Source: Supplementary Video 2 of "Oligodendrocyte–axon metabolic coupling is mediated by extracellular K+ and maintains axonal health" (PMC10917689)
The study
The authors remove optic nerves from adult mice, keep them alive in oxygenated artificial cerebrospinal fluid at 37 °C, stimulate them electrically through suction electrodes, and use two-photon imaging of fluorescent sensors to study calcium and metabolites in oligodendrocytes and axons.

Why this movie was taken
It is an example recording from the axons themselves, complementing recordings from oligodendrocytes. RCL-GCaMP6s (Ai96) mice received an AAV carrying Cre into the eye, so that optic nerve axons express the calcium sensor GCaMP6s (brighter when calcium rises). No drug is mentioned. One field is shown, in the paper's method 15–20 µm below the nerve surface. The nerve is stimulated at 50 Hz for 30 s; a white square at top right marks this period. Images were acquired at 2.96 Hz; the printed clock runs from -00:20 to 02:30 (min:s). Scale bar 10 µm. The display colours are not explained; they probably code signal intensity.

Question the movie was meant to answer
Does calcium in optic nerve axons change around a period of high-frequency electrical stimulation, and if so when and where?

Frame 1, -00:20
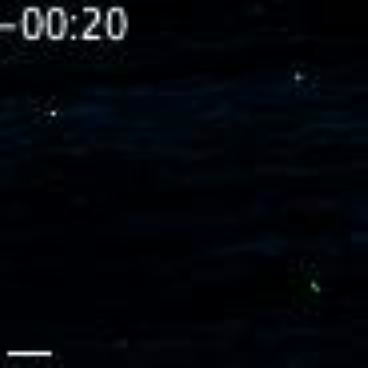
These are axons of retinal ganglion cells, running in parallel bundles through an optic nerve that is now cut from both eye and brain. In the adult mouse nearly all of them are wrapped by oligodendrocytes, and spikes jump between nodes of Ranvier. Sodium entering with each spike is pumped out by the Na⁺/K⁺-ATPase, while calcium pumps, exchangers and mitochondria hold free axonal calcium near 100 nM, as known from other neurons. Fifty spikes per second for 30 s will test that balance: calcium could enter through voltage-gated channels or reversed Na⁺/Ca²⁺ exchange, or leave internal stores. GCaMP6s is slow, so it should report the accumulated load rather than single spikes.

Twenty seconds before the train, the axons are at rest with low calcium: the GCaMP6s signal is barely above background, just faint streaks along the nerve's long axis, somewhat stronger in one band of fibres. That band may simply hold more Cre-expressing axons, since brightness reflects sensor amount as well as calcium. Three isolated bright spots could be axonal swellings with high calcium, perhaps injured during dissection, or autofluorescent deposits; a single frame cannot separate these. Dim axons do suggest that most of the labelled fibres are not calcium-overloaded.

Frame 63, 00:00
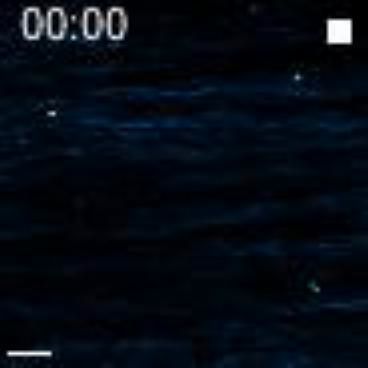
The axons are beginning to load with calcium as the train starts. Through the 20 s of rest their GCaMP6s signal stayed flat, so pumps and exchangers were holding calcium steady without spontaneous waves. At clock 00:00, with the stimulus marker on, streaks along the fibres brighten in many bundles across the field, which indicates recruitment of many axons.

A spike moving at about a metre per second or faster crosses this roughly 80 µm field in under 0.1 ms, so the stretches should light up together at this frame rate. The brightening runs along tens of micrometres of fibre rather than in isolated dots, hinting that calcium rises along internodes and not only at nodes, although overlapping axons could blur that. So early a rise fits entry through voltage-gated channels, perhaps with store release; reversed Na⁺/Ca²⁺ exchange would probably need more sodium build-up. The fibres' uneven brightness may reflect sensor amount.

The three spots barely change, favouring autofluorescent deposits or sensor already saturated in damaged swellings.

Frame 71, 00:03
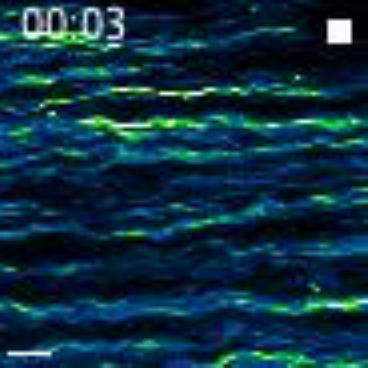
The axons are now accumulating calcium faster than they can clear it. After roughly 150 stimuli, if the train began at zero, the GCaMP6s signal has risen along fibres throughout the field, to about a third of the brightness it would need to fill the display in the brightest bundles, and was still climbing over the last second. The rise is slight through the first second, then steep, and both ends of the field follow it together within about 0.2 s. That fits calcium from successive spikes summing within each axon, not a slow wave. The steepening need not mean faster entry: GCaMP6s responds slowly and cooperatively, so its brightness climbs disproportionately as calcium builds.

Fibres faintly visible at rest tend to respond early, probably partly because they hold more sensor. The link is loose, though: a fibre beside the lower bundle, dark before the train, is among the first to brighten, so axons also differ in how fast they load. Elongated bright stretches still favour internodal calcium, though gaps could be fibres leaving focus. Sodium loading could by now add reversed Na⁺/Ca²⁺ exchange to channel entry; this movie cannot separate them. The three spots still do not follow the train.

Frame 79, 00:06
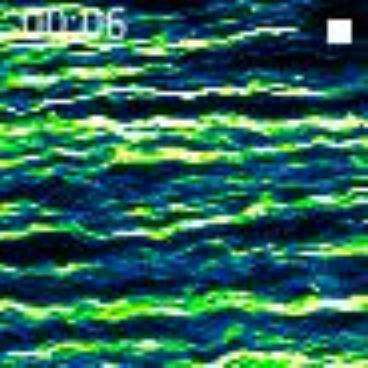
The axons are still gaining calcium faster than they remove it, about 300 stimuli into the train if every pulse was delivered. The GCaMP6s signal climbs steadily over these three seconds with no plateau, and fibres that were barely visible have joined the early responders. Pumps, exchangers and mitochondria probably work harder as calcium rises, but have not yet matched entry. The brightest fibres now reach the top of the display range, so their later load may be underestimated.

Several interrupted streaks have filled in along their length, including a long fibre in the middle of the nerve. Those dim stretches were therefore at least partly in focus, which weakens my earlier explanation for some gaps and strengthens the case for calcium rising along internodes. Local entry plus diffusion from nodes remains possible, although no front is seen spreading. Dark strips between bundles probably contain unlabelled axons or glia. The isolated spots still do not share the rise.

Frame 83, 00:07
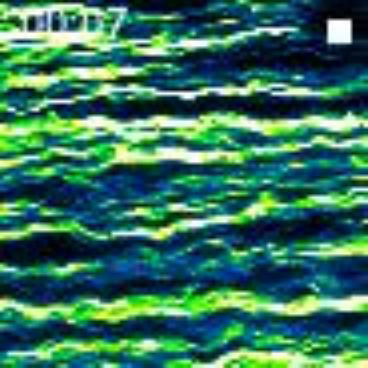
The axons are still loading calcium, about 370 stimuli into the train if all were delivered, but removal is now catching up with entry. GCaMP6s still gains along moderately bright bundles in the middle of the nerve and in the dimmer fibres beside them, yet the gain per second falls to less than half within this short interval. Fibres well below the display ceiling slow down too, and only a few per cent of the field is near that ceiling, so the slowing is not a display effect. Pumps, exchangers and mitochondria working harder as calcium rises, or weaker entry per second, would both do this; approaching saturation of the sensor could add to it in the most loaded axons.

The long fibre in the middle of the nerve keeps its dimmer bend between brighter stretches while the whole length brightens a little. That fixed pattern suits calcium rising together along the axon, with differences in focus, calibre or sensor amount setting local brightness, better than calcium spreading from a few entry points. The faint haze gaining signal between some bundles is probably out-of-focus axons, though weakly labelled fibres could contribute.

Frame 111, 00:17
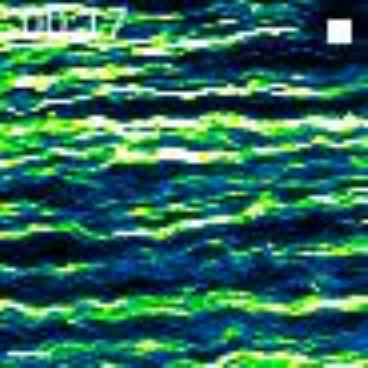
The axons pass their calcium peak about nine seconds into the train, while stimulation continues, so removal now slightly exceeds entry. GCaMP6s holds roughly steady for the first few seconds, then sinks gradually to about nine tenths of its maximum: the broad lower bundle and the dimmer fibres in the middle of the nerve lose brightness along their length, with no front travelling through them. Fibres in the lower part of the nerve turn first, near 8 s, and some upper bundles only at 10–11 s, so axons differ in when the balance tips. The brightest stretches are still near the display ceiling, which may hide a similar fall.

Pumps, exchangers and mitochondria have probably caught up, while entry per second may be falling because calcium channels inactivate or spikes weaken. In mouse optic nerve, spikes of small axons already decline above about 9 Hz and even the largest above about 45 Hz, which was attributed to sodium collecting inside the axons rather than to extracellular potassium (PMC9937793). The movie cannot tell these apart without a spike recording. Activity-driven acidification or bleaching could also dim GCaMP6s somewhat. The fibres keep their shape and position, making a large focus shift less likely.

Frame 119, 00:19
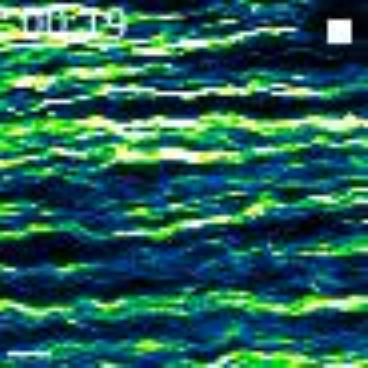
The axons keep losing calcium although the train is still running, about 950 pulses in if all were delivered. GCaMP6s dims smoothly over these two seconds, faster than before, along the lower bundle, the dim bend of the long middle fibre and the haze between bundles. Some stretches that had been at the display ceiling now dip below it, so the fall also involves brightly labelled axons. No dark front travels along the fibres, and their bright-dim pattern persists, as expected if the balance between entry and removal shifts along whole axons.

The parallel decline suits causes that many axons share, such as sodium loading that weakens spikes, channel inactivation or stronger extrusion, and acidification could still dim the sensor. Bleaching seems a less likely main cause, because the signal was flat at rest, though small losses would be hard to see there. Calcium remains well above rest, so entry probably continues; a faster fall when stimulation stops would support that.

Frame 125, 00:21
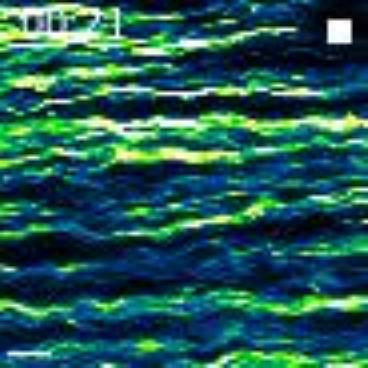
The axons continue to unload calcium under stimulation, about 1,050 pulses in if all were delivered. GCaMP6s falls by small, steady steps: the middle of the lower bundle and the dim bend of the long middle fibre weaken further, and a thick fibre stretch in the upper half drops below the display ceiling along much of its length. No fibre switches off abruptly, which argues against axons suddenly and completely ceasing to conduct; intermittent spike failures, weaker entry per spike or stronger extrusion would all give this graded fall.

The decline has lasted several seconds, longer than GCaMP6s usually needs to release calcium, so it probably follows a slow shift in the axons' balance rather than sensor lag. Falling calcium also gives no sign of failing extrusion, as severe ATP shortage might cause, although acidification could still contribute. Some thin fibres stay at the ceiling, so whether they decline equally is unknown.

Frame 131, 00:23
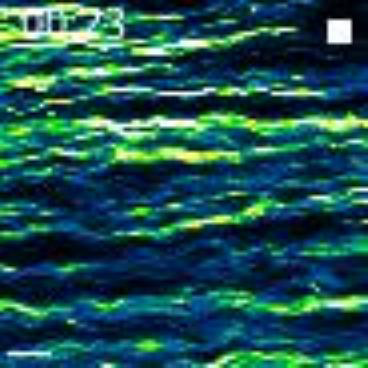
The axons are still losing calcium under stimulation, about 1,150 pulses in if all were delivered. GCaMP6s slips further in the faint fibres and haze between bundles and in the middle of the lower bundle, with no sudden step. A thin, slanting fibre near the upper edge and a short stretch of another thin fibre below it now leave the display ceiling, so at least some of the thin fibres I could not judge before share the decline. Others remain clipped.

Across the field the signal drops from about 72% to 65% of its peak over these two seconds, so removal still clearly exceeds entry, as spikes weaken, channels inactivate or extrusion strengthens. Calcium well above rest suggests that many axons are still firing, although slow clearance could hold up part of the signal.

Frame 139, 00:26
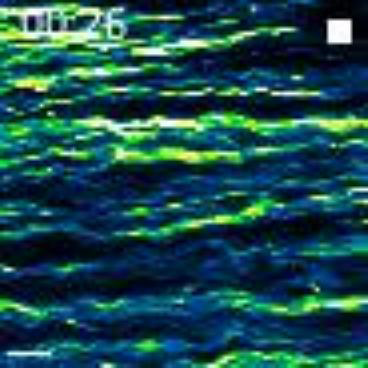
The axons keep drifting down from their calcium peak while still under stimulation, about 1,300 pulses in if all were delivered, but the drift is now slowing. GCaMP6s dims gradually in the lower bundle and in faint fibres through the middle of the nerve. A long thin fibre in the upper half, largely clipped at clock 00:23, now falls below the display ceiling along part of its length, so the decline extends to more of the strongly labelled axons. A few short stretches remain clipped.

The signal has sunk to nearly 60% of its peak and loses less each second than it did at clock 00:21, so entry and removal are approaching a new balance. A drift over many seconds suits slow ionic changes, such as sodium building up inside axons and making their spikes smaller or less reliable. Potassium outside them rises too, but in mouse optic nerve glial buffering keeps it too low to impair spikes (PMC9937793). Slow channel inactivation would look the same. Calcium does not climb again, so extrusion shows no sign of collapsing late in the train.

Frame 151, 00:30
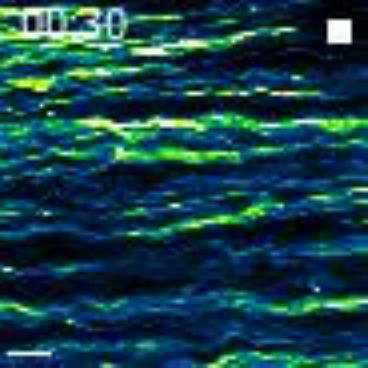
The axons end the train still loaded with calcium, then begin to lose it faster, after about 1,500 pulses if all were delivered. For the first three of these four seconds GCaMP6s almost levels off at about 55% of its peak, so entry and removal have nearly balanced at a lower calcium level. In the last second the drop is larger: the long middle fibre, the lower bundle and the thick fibre stretch in the upper half dim together along their length, and more of the thin fibres leave the display ceiling.

The marker is still on, but this is when a 30 s train should be ending, so the likeliest cause is that spikes have just stopped and extrusion and mitochondrial uptake are no longer opposed by entry; marker and signal may be out of step by up to a second. That would mean much of the late signal was sustained by continued firing, as I suggested at clock 00:19. One brief step could also include a slight focus shift, so the next seconds must confirm it. The small isolated spots hold their brightness, which argues against a general loss of light.

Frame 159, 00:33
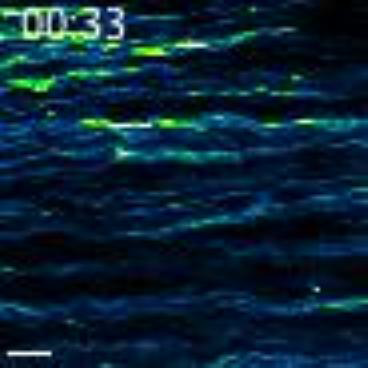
The axons are now clearing calcium quickly because the train has ended and removal is no longer opposed by spike-driven entry. With the stimulus marker off, GCaMP6s falls progressively over these three seconds, from about half to a quarter of its peak, far faster than its drift during stimulation. The long middle fibre, the lower bundle and the thick stretch above them dim together, in place and with no travelling front. This steady fall, with fibre shapes unchanged, makes a focus shift unlikely and confirms that continuing entry sustained the late signal.

Plasma-membrane pumps, Na⁺/Ca²⁺ exchange and mitochondria probably share the clearance, but GCaMP6s releases calcium slowly, so the true fall may be faster. Such prompt recovery suggests that lingering sodium is not driving much calcium in through reversed exchange. Some upper fibres stay bright, either because they hold more sensor or clear more slowly.

The spot near the lower bundle holds its brightness, while the two upper spots dim to below their pre-train level although the axons are still above theirs. Calcium alone therefore cannot explain their dimming; a small tissue shift is likelier.

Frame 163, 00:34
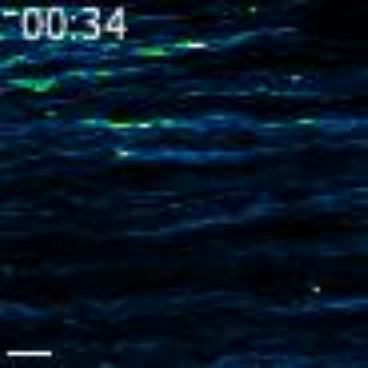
The axons are still clearing calcium about four seconds after the train, and the more weakly labelled fibres are approaching their faint resting appearance. Over little more than a second, GCaMP6s falls smoothly along the lower bundle and the slanting fibre in the middle of the nerve. The bright upper fibres, which seemed to lag, now dim too, and their clipped stretches shorten, so they are also recovering. Their remaining brightness may reflect more sensor, which also buffers calcium and can slow its fall, or weaker extrusion.

Because whole lengths dim in place, clearance probably works along the axon membrane and in mitochondria rather than only at a few sites. The pace is close to how slowly GCaMP6s itself releases calcium, so calcium may be nearer rest than the signal suggests.

A compact spot at the end of one upper-half fibre stays bright while the fibre fades, perhaps a swelling retaining calcium, dense sensor or an autofluorescent deposit. The spot near the lower bundle also persists.

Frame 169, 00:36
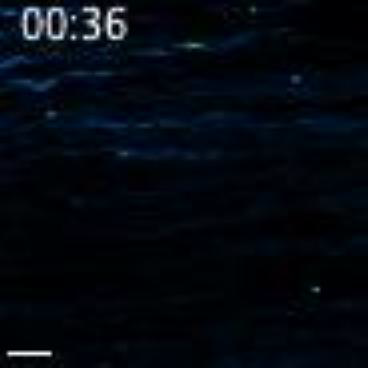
The axons have now cleared most of their calcium load, about six seconds after the train. GCaMP6s falls smoothly in every frame: the lower bundle and the slanting middle fibre almost vanish, while the long fibre and the bright upper fibres drop from near the display ceiling to faint streaks. The upper fibres' delay was therefore short and probably reflects more sensor or a larger load rather than failing extrusion. One short upper stretch fades last, but it fades too.

The field now looks close to its resting state, though GCaMP6s is insensitive at low calcium, so a small residue could remain. Sodium pumps are probably still restoring ion gradients and using ATP, which this sensor cannot show.

The compact spot at the fibre's end, which I said stayed bright, now dims strongly with it, favouring dense sensor over an autofluorescent deposit. The spot near the lower bundle holds best, and two other isolated spots outlast neighbouring fibres.

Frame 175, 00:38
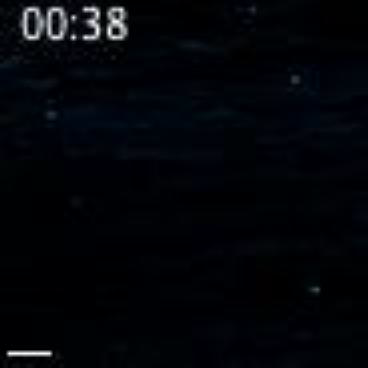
The axons are clearing the last visible part of their calcium load, about eight seconds after the train. GCaMP6s falls quickest in the first second, then tails off: the kinked fibre in the upper half, the thin fibre beside it and the last bright upper stretch all sink to bare traces. Slowing like this is expected as calcium nears its resting level and pumps and exchangers have less to remove, although slow release from the sensor also shapes the tail.

Averaged over the field, the signal crosses its pre-train level at about 00:38 and is still falling, so the axons seem to be dropping below rest, not just returning to it. In mouse optic nerve, extracellular potassium dips below its baseline after a high-frequency train as pumps keep working (PMC9937793); the hyperpolarisation this should bring would probably reduce calcium entry at rest. Lingering acidification dimming GCaMP6s is an alternative.

The three isolated spots remain visible but also dim by roughly a fifth to a third, so slight tissue movement could contribute to the dip.

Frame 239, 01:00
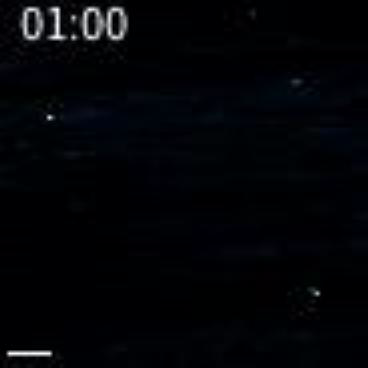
The axons finish clearing their visible calcium load within about four seconds, then dip below their pre-train level and stay there until 30 s after the train. No fibre lights up again, so there is no sign of strong after-firing or delayed calcium release. With the isolated spots left out, axonal GCaMP6s reaches its minimum near 00:47, at about two thirds of rest in the upper fibres and half in the lower ones, against a baseline that held within a few per cent before the train. A potassium undershoot, pump-driven hyperpolarisation or acidification could each produce this, and the sensor cannot separate them.

The tissue meanwhile creeps about 0.6 µm across the nerve. One spot among the upper fibres fades, then brightens between 00:45 and 00:53 as it crosses from one image line to the next, about 0.9 µm away, so this is a sampling effect and not a local calcium rise. That spot and the one near the lower bundle regain at least their pre-train brightness while nearby axons stay dim, so a general loss of light or focus does not explain the dip. The third spot stays fainter, so a local change of focus remains possible.

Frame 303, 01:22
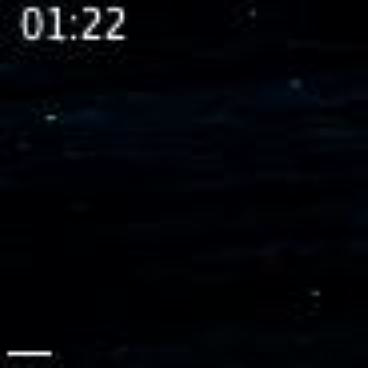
The axons stay quiet up to about 52 s after the train, with no after-firing or delayed release bright enough to see, while their GCaMP6s signal slowly returns toward its pre-train level. In the upper fibres it climbs from about 67% to 77% of rest, and in the lower ones from about 54% to 63%. A recovery over tens of seconds suits the relaxation of a potassium undershoot, slowing sodium pumps or a return of axonal pH. In mouse optic nerve the potassium undershoot also relaxes slowly after trains (PMC9937793), although those trains were longer.

The tissue keeps creeping slightly across the nerve. The spot among the upper fibres loses its brightness as it leaves the centre of an image line, which explains its change better than a reversal of focus or nerve volume. The spot near the lower bundle also dims, and part of that could be a slight change in depth. Because there is no calcium-insensitive reference, some of the apparent recovery could come from such movement, but its steady course across many fibres favours a real change in the axons or their sensor.

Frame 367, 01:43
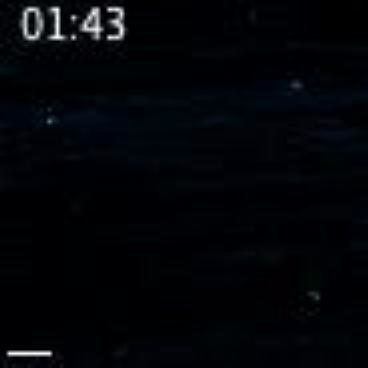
The axons remain quiet up to about 73 s after the train, and their slow return toward the pre-train level continues. No fibre flashes or brightens suddenly, so there is no visible after-firing or delayed release. GCaMP6s in the upper fibres creeps from about 77% to 83% of rest, and in the lower ones from about 63% to 67%, too slowly to notice from one frame to the next. The axons are therefore still settling more than a minute after firing stopped, which fits slow restoration of ion gradients or pH rather than calcium handling itself, since the calcium load was gone within about eight seconds.

The tissue still creeps across the nerve: the isolated spots and a faint fibre nearby shift the same way by roughly half a micrometre. Slow volume adjustment as ions and water redistribute, or simple drift of the nerve in its electrodes, would both do this. One upper spot dims and then sharpens as it moves from one image line to the next, so its brightness reports position, not calcium.

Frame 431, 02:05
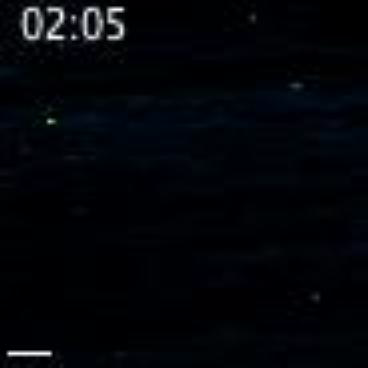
The axons stay quiet up to about 95 s after the train, with no lasting brightening of any single fibre and no visible after-firing, while their calcium signal goes on returning toward rest. In the upper fibres GCaMP6s reaches about 91% of its pre-train level, up from 83%; the lower ones reach only about three quarters. The return is therefore uneven across the nerve. Lower axons may recover more slowly, or that side may have moved slightly out of focus, as the steady dimming of the spot near the lower bundle suggests.

The spot at the edge of the upper band is brightest until about 01:58, when it sits centred on an image line, and later lengthens slightly along the nerve. Its rise follows the creep of the tissue, so a calcium rise in a damaged swelling need not be invoked, and neighbouring fibres show nothing similar. Bleaching is not a good account of the axons here, because their signal is increasing.

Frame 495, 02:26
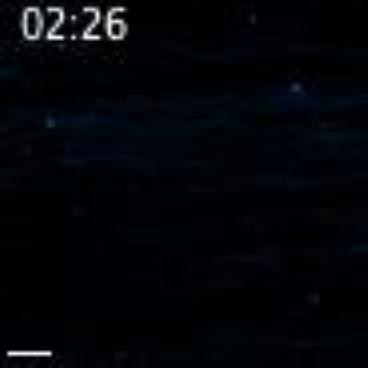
The axons remain quiet almost two minutes after the train, with no fibre flashing or reloading, and those in the upper part of the nerve are almost back at their pre-train level. Their GCaMP6s signal rises from about 91% to 96% of rest and is flattening, as expected when a slow after-effect of firing nears its end. Lower fibres stay near three quarters of rest, and the spot among them is now very faint, so a slight change of depth on that side may hide part of their recovery. The slow time course suits ion gradients or pH being restored, but the sensor cannot say which.

The spot at the edge of the upper band stays sharp until about 02:12, then dims and blurs over some ten seconds. All the isolated spots also shift together across the nerve by roughly 0.4 µm, carrying this one off the centre of its image line, which explains its fading without any calcium change. The fibre beside it shows no matching rise and fall.

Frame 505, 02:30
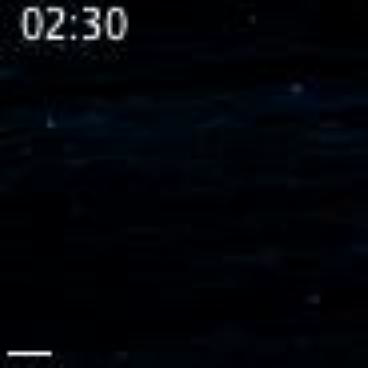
The axons end the recording quiet, two minutes after the train: over these last four seconds GCaMP6s changes no more than it flickers between frames, and no fibre reloads. Upper fibres have returned to within about 5% of their pre-train level, while lower ones remain near three quarters of it. The isolated spots hardly move.

Across the movie, calcium rose along many axons soon after stimulation began, peaked at about nine seconds, sagged to about 55% of that peak while the train continued, and fell to its resting level within about eight seconds of the end. It then dipped below rest and returned slowly over the next one to two minutes. Entry during firing therefore outran removal only early on, and clearance afterwards was prompt, so these axons probably kept enough ATP and ion gradients to drive it. The dip suggests a slower after-effect of firing, such as low extracellular potassium, pump-driven hyperpolarisation or acidification, although the movie has no reference that would exclude a contribution from tissue movement. Nor can it identify the entry route, or say whether weaker spikes, channel inactivation or stronger extrusion caused the sag.

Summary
Retinal ganglion cell axons balance calcium entry during firing against removal by pumps, exchangers and mitochondria. At rest (clock -00:20 to 00:00), GCaMP6s in these axons was dim and flat. After the 50 Hz train began, calcium rose in most labelled fibres within the first second, then steeply, slowed after about 00:06 and peaked at about 00:09. From then on the axons lost calcium although stimulation continued: the signal fell fastest around 00:20 and almost levelled off at about 55% of its peak by 00:29. When the train ended the fall quickened, and the resting level was reached at about 00:38. The signal then dipped below rest, lowest near 00:47 at about 57% of its pre-train brightness, and recovered slowly, nearly completely in the upper fibres by 02:26 but only to three quarters in the lower ones. There was no after-firing or reloading bright enough to see. Prompt clearance suggests that extrusion kept working, and so probably that ATP and ion gradients sufficed. The movie does not show the entry route, or whether weaker spikes, channel inactivation, stronger extrusion or acidification of the sensor caused the sag. In mouse optic nerve, small axons fail to sustain full spikes well below 50 Hz, which was attributed to sodium loading rather than to extracellular potassium (PMC9937793).

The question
Yes: axonal calcium changes with stimulation, and for this field the movie answers clearly that it rises and when. Compare the frame at -00:20 (rest) with 00:03 to 00:07 (rise), 00:17 to 00:30 (sag above rest), 00:33 to 00:38 (recovery), 01:00 (below rest) and 02:26 (partial return). The axons peak early and sag, whereas calcium in the oligodendrocytes of the companion movie climbs through most of its train and peaks close to its end. The "where" is answered partly: many labelled fibres brighten together along tens of micrometres, with no travelling front. Overlapping axons and the absence of a node marker prevent assigning the rise to nodes or internodes. Only a few per cent of the field nears the display ceiling, so clipping hides the peak of the brightest fibres but not the overall course; slow GCaMP6s blurs fast kinetics. One nerve without a conduction blocker or unstimulated control cannot show generality or prove that spikes are required.

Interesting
1. The sag is uneven, between axons and along what looks like one axon. By 00:29 a slanting fibre group near the upper edge keeps about 73% of its peak, but one end of the lower bundle only about 34%; the bend of the long middle fibre keeps about 37% and its straighter stretch about 56%. Differences in axon calibre and spike reliability, entry or extrusion could explain this. Clipping affects these fibres little, but several axons may overlap. Moderate confidence. Test: sparse labelling with calibre measured, ratiometric imaging, and compound action potential recording to detect weakened spikes.

2. Axonal signal dips below its pre-train level after the train and returns over one to two minutes. Extracellular potassium undershoots after trains in mouse optic nerve and spikes transiently grow (PMC9937793), so hyperpolarised axons may admit less calcium; acidification could also dim the sensor. Moderate confidence in the dip, because it appears in almost the whole field and two of three isolated spots regain their brightness during it; low in its cause, because the tissue creeps 2–3 µm and one spot stays dim. Test: a calcium-insensitive reference, pH and potassium sensors, and altered pump activity.

3. Calcium seems to rise beneath long stretches of probable myelin. This could let internodes signal activity to oligodendrocytes. In cortical myelinated axons, activity-driven calcium was largely restricted to nodal regions and the presence of internodal channels is disputed (PMC12440785), so diffusion from nodes during 1,500 pulses remains possible. Moderate confidence in the long stretches, low in the role. Test: label nodes and myelin, image faster, and block calcium channels or store release.

